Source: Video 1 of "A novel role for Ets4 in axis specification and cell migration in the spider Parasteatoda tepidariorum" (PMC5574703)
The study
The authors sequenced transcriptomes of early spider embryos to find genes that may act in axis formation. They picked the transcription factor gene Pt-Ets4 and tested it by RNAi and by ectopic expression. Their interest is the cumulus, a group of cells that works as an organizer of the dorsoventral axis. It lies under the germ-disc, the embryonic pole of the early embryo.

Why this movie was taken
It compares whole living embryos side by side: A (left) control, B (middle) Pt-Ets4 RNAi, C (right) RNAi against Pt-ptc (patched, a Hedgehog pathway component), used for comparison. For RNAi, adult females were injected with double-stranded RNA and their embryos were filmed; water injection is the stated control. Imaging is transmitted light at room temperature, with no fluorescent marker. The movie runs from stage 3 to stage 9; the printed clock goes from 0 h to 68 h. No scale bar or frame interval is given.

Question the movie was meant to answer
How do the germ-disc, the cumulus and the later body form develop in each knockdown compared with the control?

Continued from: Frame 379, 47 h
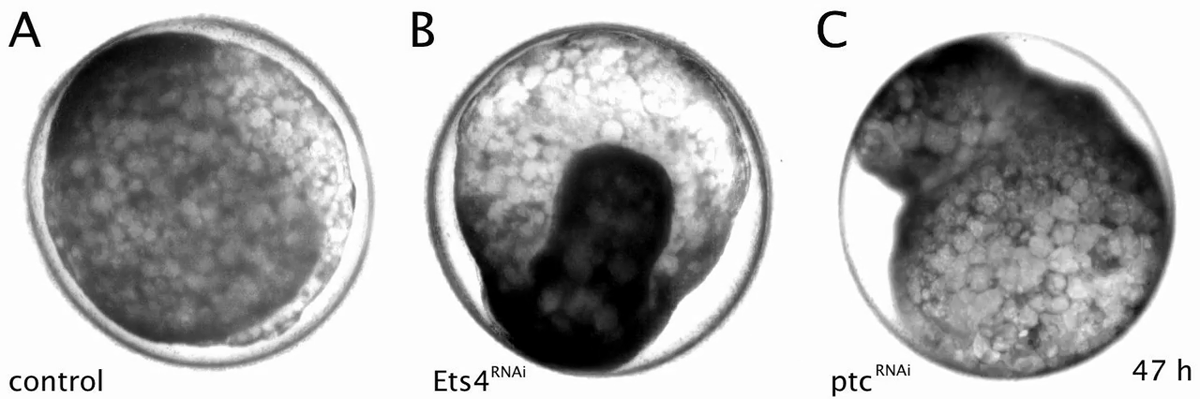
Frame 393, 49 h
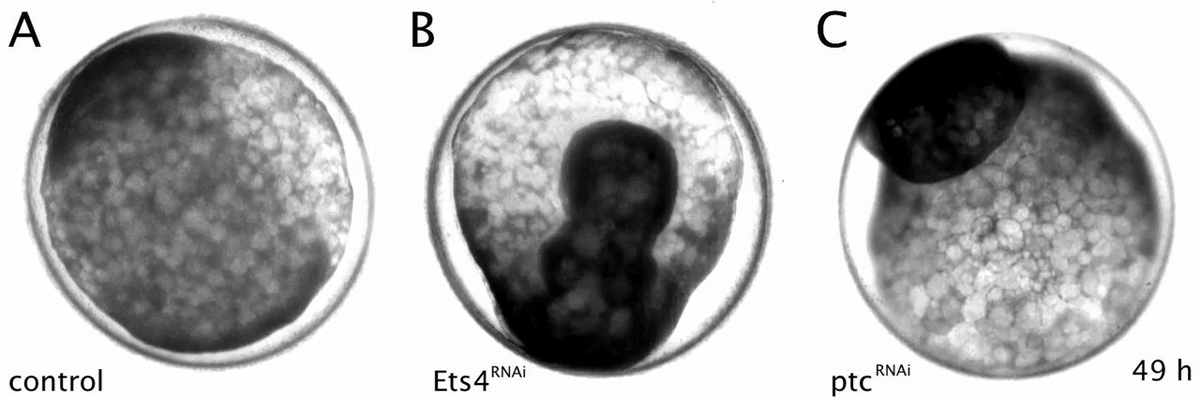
The ptc embryo's constricted smaller lobe now looks like a rounded bud lying over the yolk-rich part. It darkens fastest around 48 h, and its fuzzy junction becomes a smooth, sharp border by the end. Yolk-like granules inside grow dim and fewer in view, probably because embryonic tissue closes over them. The lobe has also tipped over the yolk, and this overlap alone would darken it. Both knockdowns therefore squeeze tissue into a bud, although only the ptc embryo kept a compact cumulus for long.

The Ets4 bud lengthens slightly over the yolk and acquires a neck. Its base shoulders swell into a second bulge behind a rounded tip, suggesting that tissue rings tighten and widen along the closed tube; whether these are segments is unknown.

In the control, dark tissue thickens along a margin where yolk showed before, while the older rim patch stays put and yolk keeps clearing on the flank between them. The face turns toward that margin by about a tenth of the radius, so rolling now adds to the change; even so, a germ band gathering around a yolk-filled gap remains the likely reading.

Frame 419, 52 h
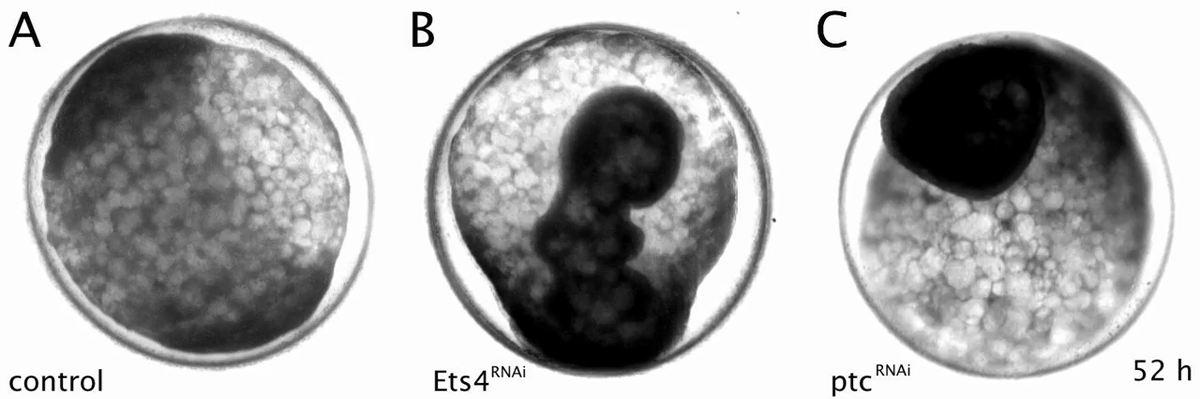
The Ets4 embryo is dividing its closed outgrowth into successive bulges. The neck behind the rounded tip tightens, and a second furrow separates the middle bulge from the base. Both furrows indent opposite flanks at the same level, so rings of tissue are probably constricting around the whole tube, as expected if segment-like zones form without a dorsal side; their segmental identity remains unproven. From about 50 to 51 h the tip also bends to one side, deepening the notch there. Uneven wall growth or buckling in the confined egg could explain this, so the bend need not mean that a dorsal axis has returned.

The ptc lobe becomes almost opaque, and only a few granules remain visible inside as it shifts further over the yolk. Its tissue is probably thickening and compacting, though overlap adds darkness.

In the control, dark tissue consolidates in two separate marginal regions with bright yolk between them. They could be the two ends of a germ band seen from the side, which would fit successful opening, but no segments or limb buds confirm it yet.

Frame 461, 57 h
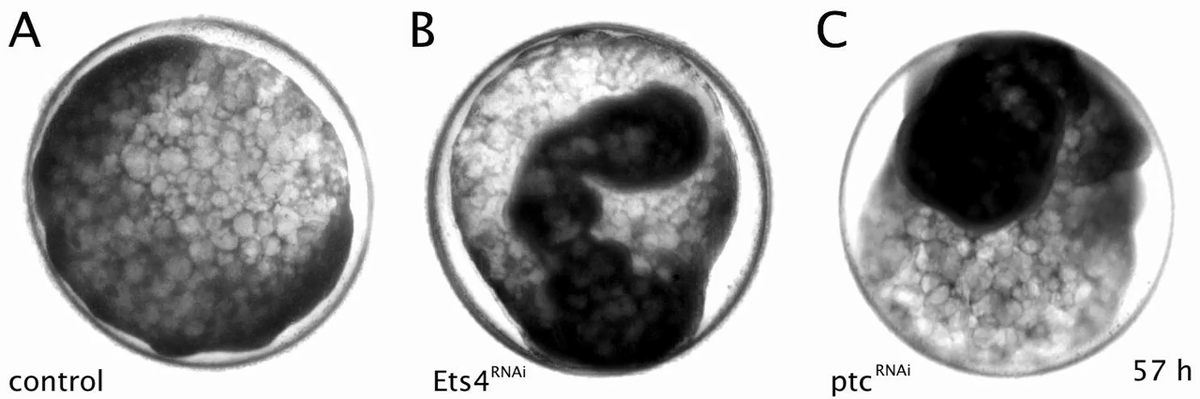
The control embryo now shows the first good sign of an organised germ band. Dark tissue forms a nearly continuous arc around a widening yolk-filled area, joining the two regions seen at 52 h, and shallow bulges scallop its outer edge from about 56 h. These are probably segments or early limb buds, so the disc has probably opened into a bilateral body. Rolling helps bring the yolk side into view but would not create the scallops.

The Ets4 outgrowth keeps lengthening and curls into a hook. Its round tip steadily stretches into a finger; the outer flank smooths as its notch opens out, while the inner notches persist. Faster growth along the outer wall, or buckling inside the egg, could cause this. The tube stays closed, with yolk-like granules inside.

In the ptc embryo, a second dark lobe becomes sharply bordered beside the first from about 55 h and bulges from the flank above an indentation. Embryonic tissue is probably folding into several masses, whereas Ets4 loss yields a single tube; the first lobe also extends over the yolk, partly by tilting.

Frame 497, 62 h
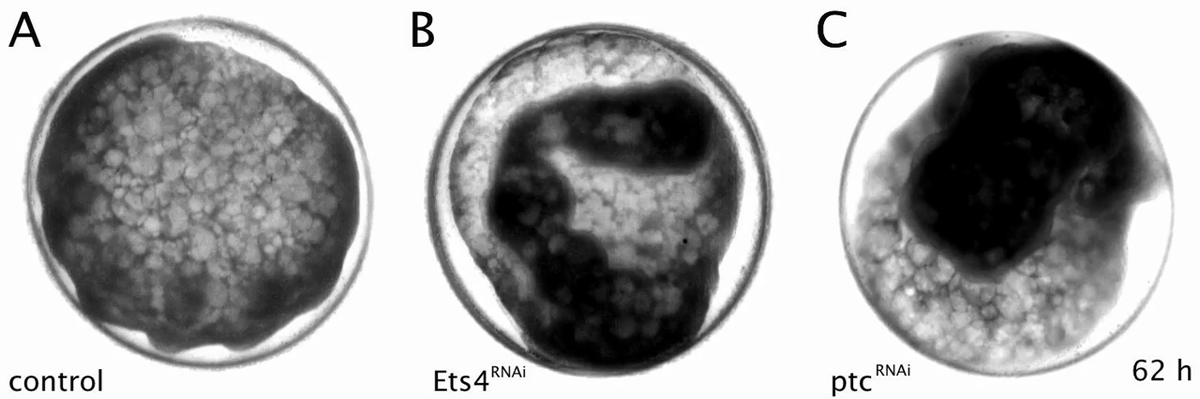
The Ets4 outgrowth keeps lengthening as a closed tube and is probably buckling because the egg confines it. Its blunt tip reaches the opposite flank by about 59 h and then hardly advances, while the bend and middle bulge keep shifting outward and the crook opens over the yolk. This supports buckling over faster outer-wall growth, though that could still contribute. Constrictions persist and pale, yolk-like cores remain in successive bulges, consistent with repeated rings around a yolk-filled tube. No dorsal opening appears.

In the control, the germ band's marginal bulges deepen and separate, especially from about 60 h, and dark lobes extend inward from that edge. This strengthens the reading of segments or limb buds in a bilateral body. The more complete dark frame around the yolk comes partly from rolling.

The ptc embryo's first lobe elongates steadily over the yolk and its boundary with the second lobe partly blurs. The masses may be joining or simply overlapping as the embryo turns; unlike Ets4, they form no single segmented-looking tube.

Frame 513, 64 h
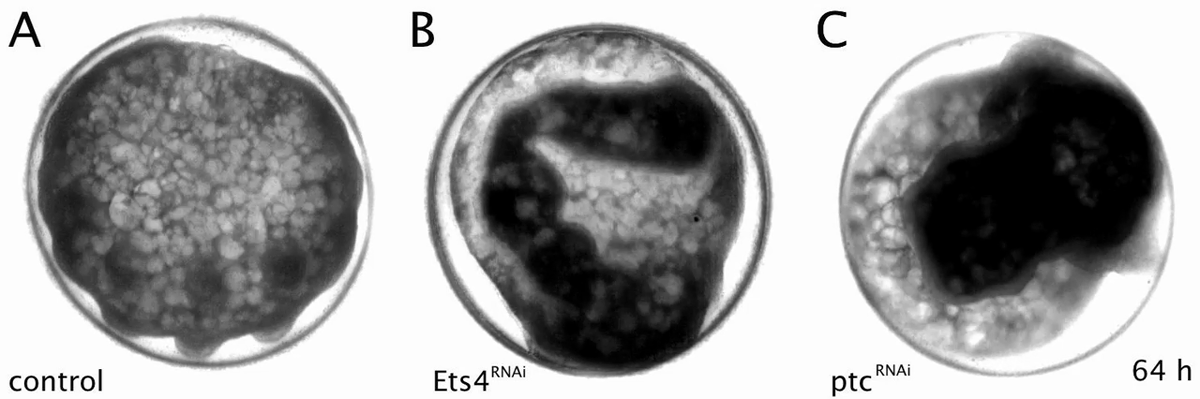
The control embryo keeps shaping its germ band. Its marginal bulges become more regular and now scallop both flanks, while dark lobes inside the margin grow more distinct and one small bud projects further toward the egg membrane. Repeated outgrowths on both sides of the yolk strengthen the case for a bilateral, segmented body forming limb buds, although bulges on the two flanks cannot yet be matched as pairs.

The Ets4 embryo changes little. The tip of its closed tube stays against the opposite flank, the bend shifts slightly outward, and the crook sharpens into a wedge. This fits continued buckling of a confined tube, now slow. Its constrictions persist and no dorsal side appears.

The ptc embryo mainly rolls: its lobe, the flank notch and the yolk-like granules within the dark mass swing round together. The junction with the second lobe disappears on one side as a small rounded lobe emerges on the other. Overlap therefore explains the earlier blurred boundary better than the masses joining, and no new morphogenesis can be read from it.

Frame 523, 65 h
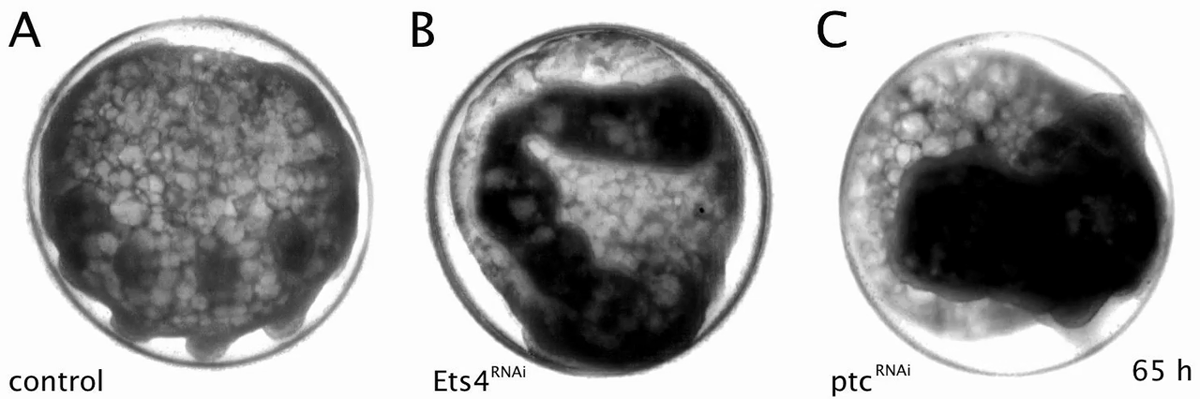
The control embryo is now growing out its limb buds. Small knobs along one margin project further toward the egg membrane, and a third becomes distinct beside the two already visible. Three dark lobes inside that margin separate more clearly from the yolk and lie at similar spacing. They are probably serial limb buds or segmental tissue, which strengthens the reading of a segmented germ band. Their slight shared shift over the yolk is probably rolling.

The Ets4 tube barely advances. Its crook narrows to a pointed cleft, while one inner notch between its bulges becomes shallower, so the confined tube is probably still folding slowly. It forms no limb-like buds and no dorsal side.

The ptc embryo keeps rolling: its main lobe, side lobe and pale internal granules swing round together, and the old flank notch leaves view. The granules dim as they turn, so overlap explains this as well as thickening tissue does. The side lobe now shows an internal boundary and a paler flank bulge, perhaps folded tissue brought into view rather than newly made.

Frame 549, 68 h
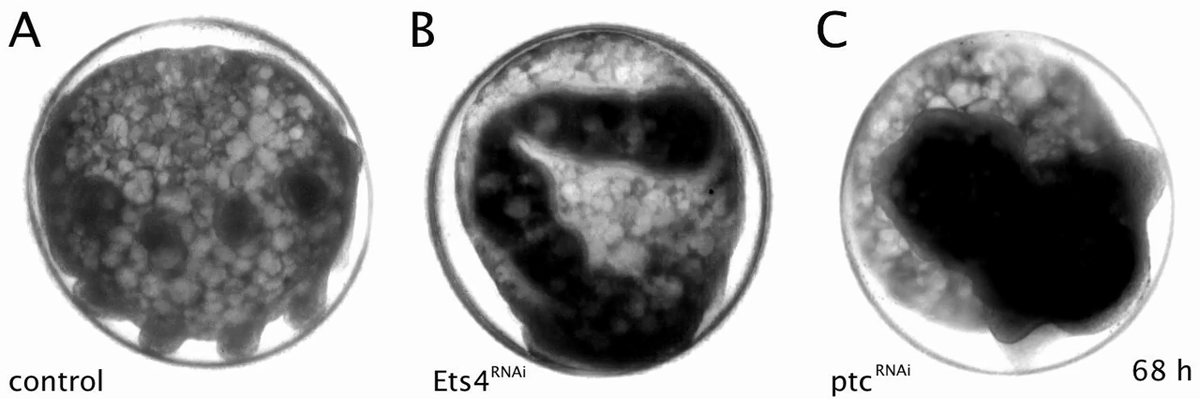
The control embryo now carries two rows of serial limb buds. Along one margin the knobs lengthen into four separate, finger-like buds, while a second row of four evenly spaced dark lobes rounds up over the yolk. The matching number and spacing suggest the left and right rows of walking legs, which makes successful opening into a bilateral germ band much more secure. Rolling probably explains much of the inner row's shift from the margin.

The Ets4 tube stays folded and closed. Its crook narrows slightly and a faint constriction appears midway along the distal arm, consistent with ring-like subdivision continuing without limb buds or a dorsal side.

The ptc embryo rolls steadily, so its lobes and flank projections swing round together. Its last internal granules fade from view, through overlap, thickening tissue, or both. The flank bulge projects as finely textured, translucent tissue, probably an epithelial fold or outgrowth. Its tissue remains in irregular masses, with neither the control's limb rows nor the Ets4 embryo's single tube.

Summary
The spider germ-disc begins radially symmetric. From other work, its cumulus carries a BMP (Dpp) signal to the rim, where overlying cells become dorsal and the disc opens into a bilateral germ band.

All three embryos condense a disc by about 6 h, as a shrinking sheet rather than by single-cell migration (PMC4982120), and form a compact primary thickening. In the control, the cumulus leaves the centre at about 20 h and reaches the rim by about 25 h. Pale patches flank it from about 32 h, and between 41 and 47 h disc tissue advances over the yolk while yolk clears on one flank with little rolling, so opening is probably under way. Scallops mark the germ band by 57 h and serial limb buds by 62 to 68 h.

The Ets4 thickening pales and loosens from about 13 h, before the control cumulus migrates, and is scattered by 22 to 24 h. Its tissue forms a closed ring by 30 to 34 h, narrows into a bud from about 41 h, and lengthens into a constricted tube that folds inside the egg.

The ptc cumulus stays inside the disc, shrinking but lasting to about 35 h. A probable ectopic opening starts around it at 25 to 28 h; irregular tissue lobes follow.

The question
The movie answers this partly. It clearly shows three outcomes: the control cumulus migrates and limb rows form; the Ets4 cumulus forms but disperses, and the body stays a closed tube; the ptc cumulus persists without migrating, and the body becomes irregular. The 24 h frame shows the cumulus difference, 41 and 52 h the Ets4 ring and tube, and 68 h the final forms.

Ets4 therefore appears necessary for cumulus integrity rather than for its initial formation, and its loss fits failure of the dorsoventral axis. An independent Pt-Ets4 knockdown also saw the cumulus fail to migrate and disperse, with tail-like protrusions, yet some embryos still moved asymmetrically toward a germ band (PMC9535882). BMP signalling, dorsal fate and cell identity are not visible, the control opening is seen only obliquely, and one embryo per treatment gives no frequency.

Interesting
1. The Ets4 tube forms successive constrictions (47 to 68 h) without a visible dorsal side. Loss of Dpp also leaves embryos radially symmetric (PMC7128009), so segment-like patterning along the body may not need a dorsoventral axis. The constrictions are clear, but their segmental identity is only moderately likely, since confined buckling could contribute. Staining for *engrailed* or *hedgehog* stripes, and filming embryos with relaxed confinement, would separate these.

2. A paler group stays at the control disc centre when the cumulus leaves (24 h), then dissolves into mottling by 28 h. Cells internalised there are known to become both cumulus and central endoderm (PMC9535882), so the group is probably endoderm. Cells given extra Ets4 in this study's other movies leave the epithelium and scatter singly, so Ets4 alone does not make a cohesive cluster. Confidence is moderate. Labelling single cells and staining for cumulus and endodermal markers would test what holds the migrating group together.

3. The ptc tissue beside the stranded cumulus becomes pale and coarse from about 25 h, about when the control cumulus reaches its rim. Arrested cumulus cells are known to express *dpp* and to induce ectopic dorsal fields around them (PMC7128009), so the timing of opening may depend on the cumulus or disc age rather than on arrival at the rim. Confidence is moderate because exposed yolk looks similar. Phospho-Mad staining, membrane-labelled imaging and combined ptc and dpp knockdown would test this.

